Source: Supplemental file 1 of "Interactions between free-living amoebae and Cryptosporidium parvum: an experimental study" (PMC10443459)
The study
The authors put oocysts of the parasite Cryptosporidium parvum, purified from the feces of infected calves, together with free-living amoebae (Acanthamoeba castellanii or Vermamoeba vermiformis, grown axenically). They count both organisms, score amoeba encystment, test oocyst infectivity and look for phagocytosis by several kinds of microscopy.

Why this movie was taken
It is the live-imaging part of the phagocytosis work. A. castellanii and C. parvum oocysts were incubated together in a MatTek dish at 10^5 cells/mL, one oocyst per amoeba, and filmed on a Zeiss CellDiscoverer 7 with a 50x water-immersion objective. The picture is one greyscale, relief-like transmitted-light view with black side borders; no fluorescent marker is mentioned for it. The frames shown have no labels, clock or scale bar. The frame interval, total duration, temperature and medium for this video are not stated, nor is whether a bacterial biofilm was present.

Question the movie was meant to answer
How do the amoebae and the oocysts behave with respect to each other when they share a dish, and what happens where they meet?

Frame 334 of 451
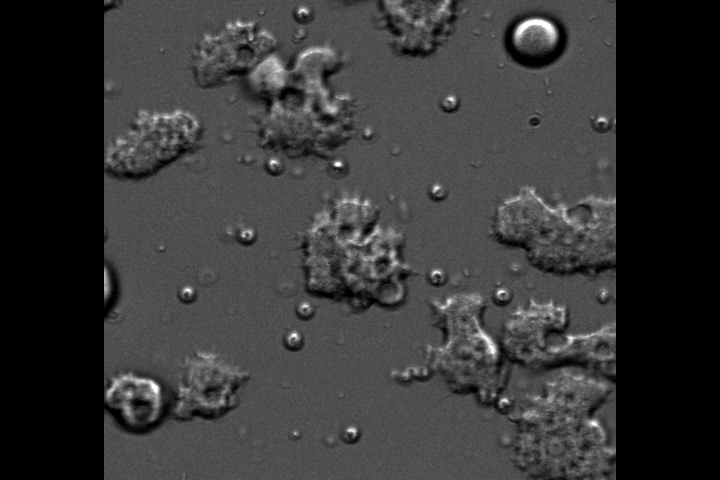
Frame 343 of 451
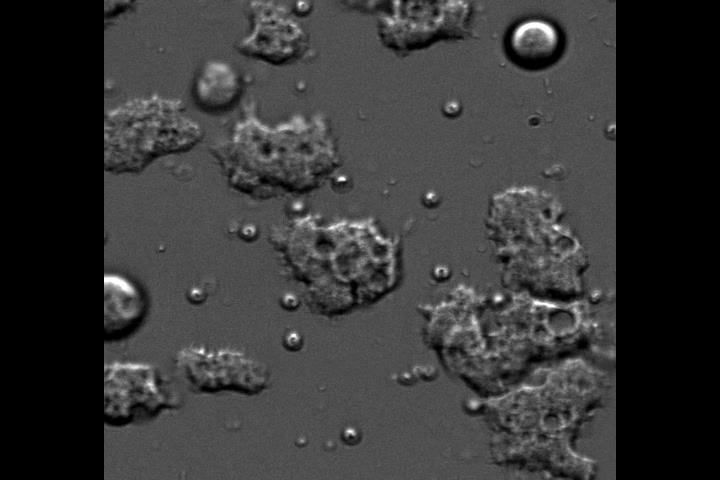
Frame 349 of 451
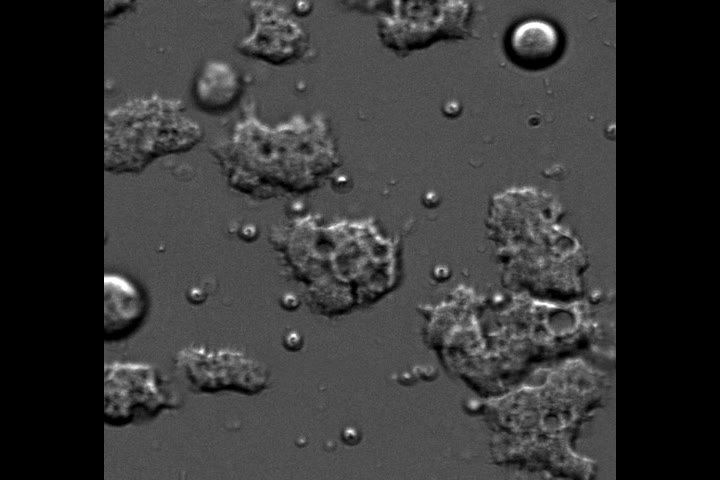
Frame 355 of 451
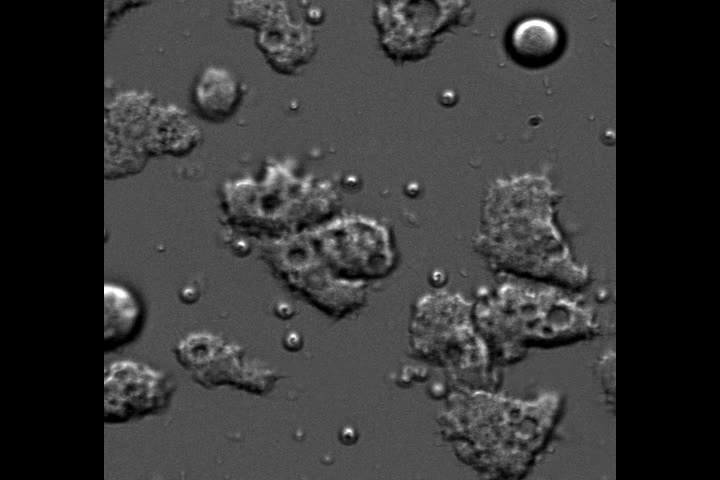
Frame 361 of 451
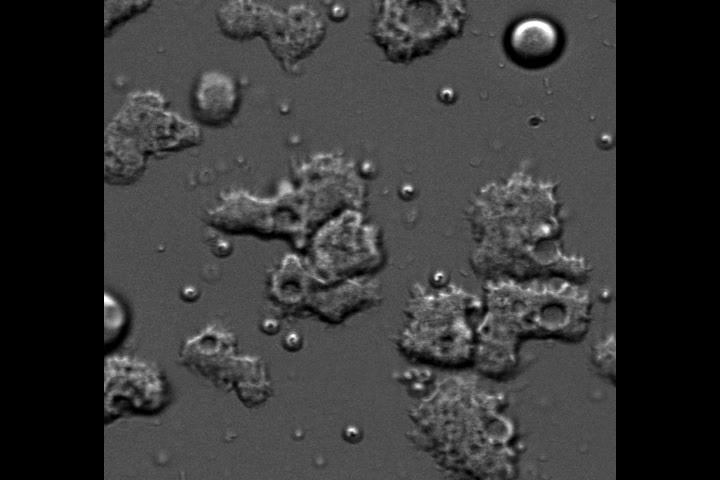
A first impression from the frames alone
Compact body's visible outline shrinks to a bright spot within an amoeba: possible cell-on-cell engulfment. Seen: the round body is free at frames 343-361, meets the left amoeba by frames 373-391, is a bright patch on it near frame 412, bright lumps at frames 422-427, and a smaller blurred bright spot well within its outline at frames 440-451. It is not released. Established knowledge: Acanthamoeba can ingest other cells, including its own kind. Inference: progressive wrapping or ingestion fits the shrinking outline, but so does carriage above focus or flattening of a respreading rounded cell. It matters because the clearest possible ingestion target here may not be an oocyst at all.

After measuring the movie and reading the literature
Rounded body overlapped by an amoeba; eating unproven
A rounded body, probably an amoeba that has rounded up, is overlapped by a neighbouring amoeba and looks swallowed in the last two distinct pictures, but what looks like the same body appeared just as swallowed earlier in the film and was then free and whole, so eating is not shown.

The test that would decide this, a z-stack or labelled cells followed past the last frame, cannot be run on this movie. What can be checked does not support a progressive ingestion, but does not exclude one beginning at the very end.

The first reader followed a rounded body that meets a spiky amoeba at the left and ends as a bright patch inside its outline. The contact is real. The 451 frames hold only 80 distinct pictures, though, and the final 'inside' state is two of them.

The course is not one-way. The body is touched from about 362-367, overlapped from 386, and is a bright patch in a spiky outline at 392-409. It then projects again as a smooth dome at 410-415 and 428-433, and is covered at 434-451. The share of its surroundings that is not background runs 0.53-0.60, then 0.43-0.50, then 0.68-0.96.

The reader's shrinkage is partly there. At threshold 14 the last two bright areas, 725 and 798 pixels, are below all eight earlier overlap values (861-1063), but they lie within the free body's 580-839. At none of five thresholds is the final patch smaller than the free body. The measure is weak, because texture on other cells reaches 692 at its 95th percentile.

The movie also holds a comparison. There were two close overlap episodes, and one of two ended in release. At 319-324 the body was a lumpy patch almost wholly ringed by amoeba (0.97), much like 440-451; at 343-349 a smooth body was free. The body cannot be picked out at 325-330, so its identity rests on continuity across that gap, and this earlier episode might itself have been brief uptake. Either way, the appearance alone does not show lasting ingestion. By eye, no crisp rim like that of the large vacuoles forms round the body.

The best explanation is that a crawling amoeba passes under or partly over a raised, rounded cell and moves it slightly. The cell's height and identity are inferred. Against this, the body is still held at the end, is then most fully surrounded for this encounter, and had lobes over it at 416-427. The claim covers one body in one movie.

The paper does not mention the event. It says of oocysts that they seemed incorporated but were always released, and none of its six figures shows a cell-sized inclusion. Amoeba-eating amoebae are well shown in Dictyostelium caveatum, and nibbling is reviewed across protists. I found no open paper filming Acanthamoeba eating Acanthamoeba, and this movie does not supply one.

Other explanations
1. True engulfment under way at the end of the clip, about 17%. For: body within the outline in 2 of 2 last pictures, not released, bright area lower than in earlier overlap, lobes at 416-427. Against: only two distinct pictures; equal-looking overlap was followed by a free body in the other episode; no crisp vacuole rim; final area not below free size.
2. The rounded body is a live amoeba respreading on or beside its neighbour, about 8%. For: its outline changes over the film, and another cell rounds up and respreads at lower left near 313-349. Against: back to a smooth dome at 410-415 and 428-433.
3. Partial wrapping or nibbling, about 5%. For: lumps at 416-427. Against: no fragment seen to leave.
4. Pure artefact (drift, spliced frames), negligible: frames are duplicated but in order, drift is a few px. Duplication makes the event look longer sampled than it is.

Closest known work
Nearest: PMC10443459 (opened), the same movie: oocysts seem incorporated, then are always released. Same appearance of uptake then release; differs in that the object here is a larger rounded body.
PMC1790701 (opened in passages): Dictyostelium caveatum engulfs live D. discoideum within about 2-3 minutes of contact, and leaves part of large prey; it does not surround its own kind, though cannibalistic mutants are cited. Same theme; there cells are labelled and uptake completes, here neither.
PMC8616307 (opened in passages): trogocytosis review, listing Hartmannella-Acanthamoeba with mammalian-cell targets and mentioning cannibalism between close species. No whole-cell Acanthamoeba-on-Acanthamoeba uptake in the passages read.
PMC12626805 and PMC9806144 (opened with word search only): no match for engulfment or cannibalism terms.
Searches 7, 8, 20, 23 and 25 returned no open paper filming Acanthamoeba ingesting Acanthamoeba; the first reader's background claim of cannibalism was not verified. Left as new: nothing established, only an unresolved overlap of one body.

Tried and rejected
An automatic blob tracker began from a wrong seed and followed other cells; its table was discarded for hand-placed centres. My first statement that the patch does not shrink at all was too strong: the last two pictures are below the earlier overlap values at thresholds 14 and 30. Bright area is weakly specific (null 95th percentile 692 px). Fine-texture ratio as a depth measure was not decisive. Host footprint gain could not be measured at the frame edge. Body-to-oocyst size was not isolated, so none is claimed. A contact sheet of pictures before frame 300 came out blank; earlier light contacts are therefore described by eye and not counted.

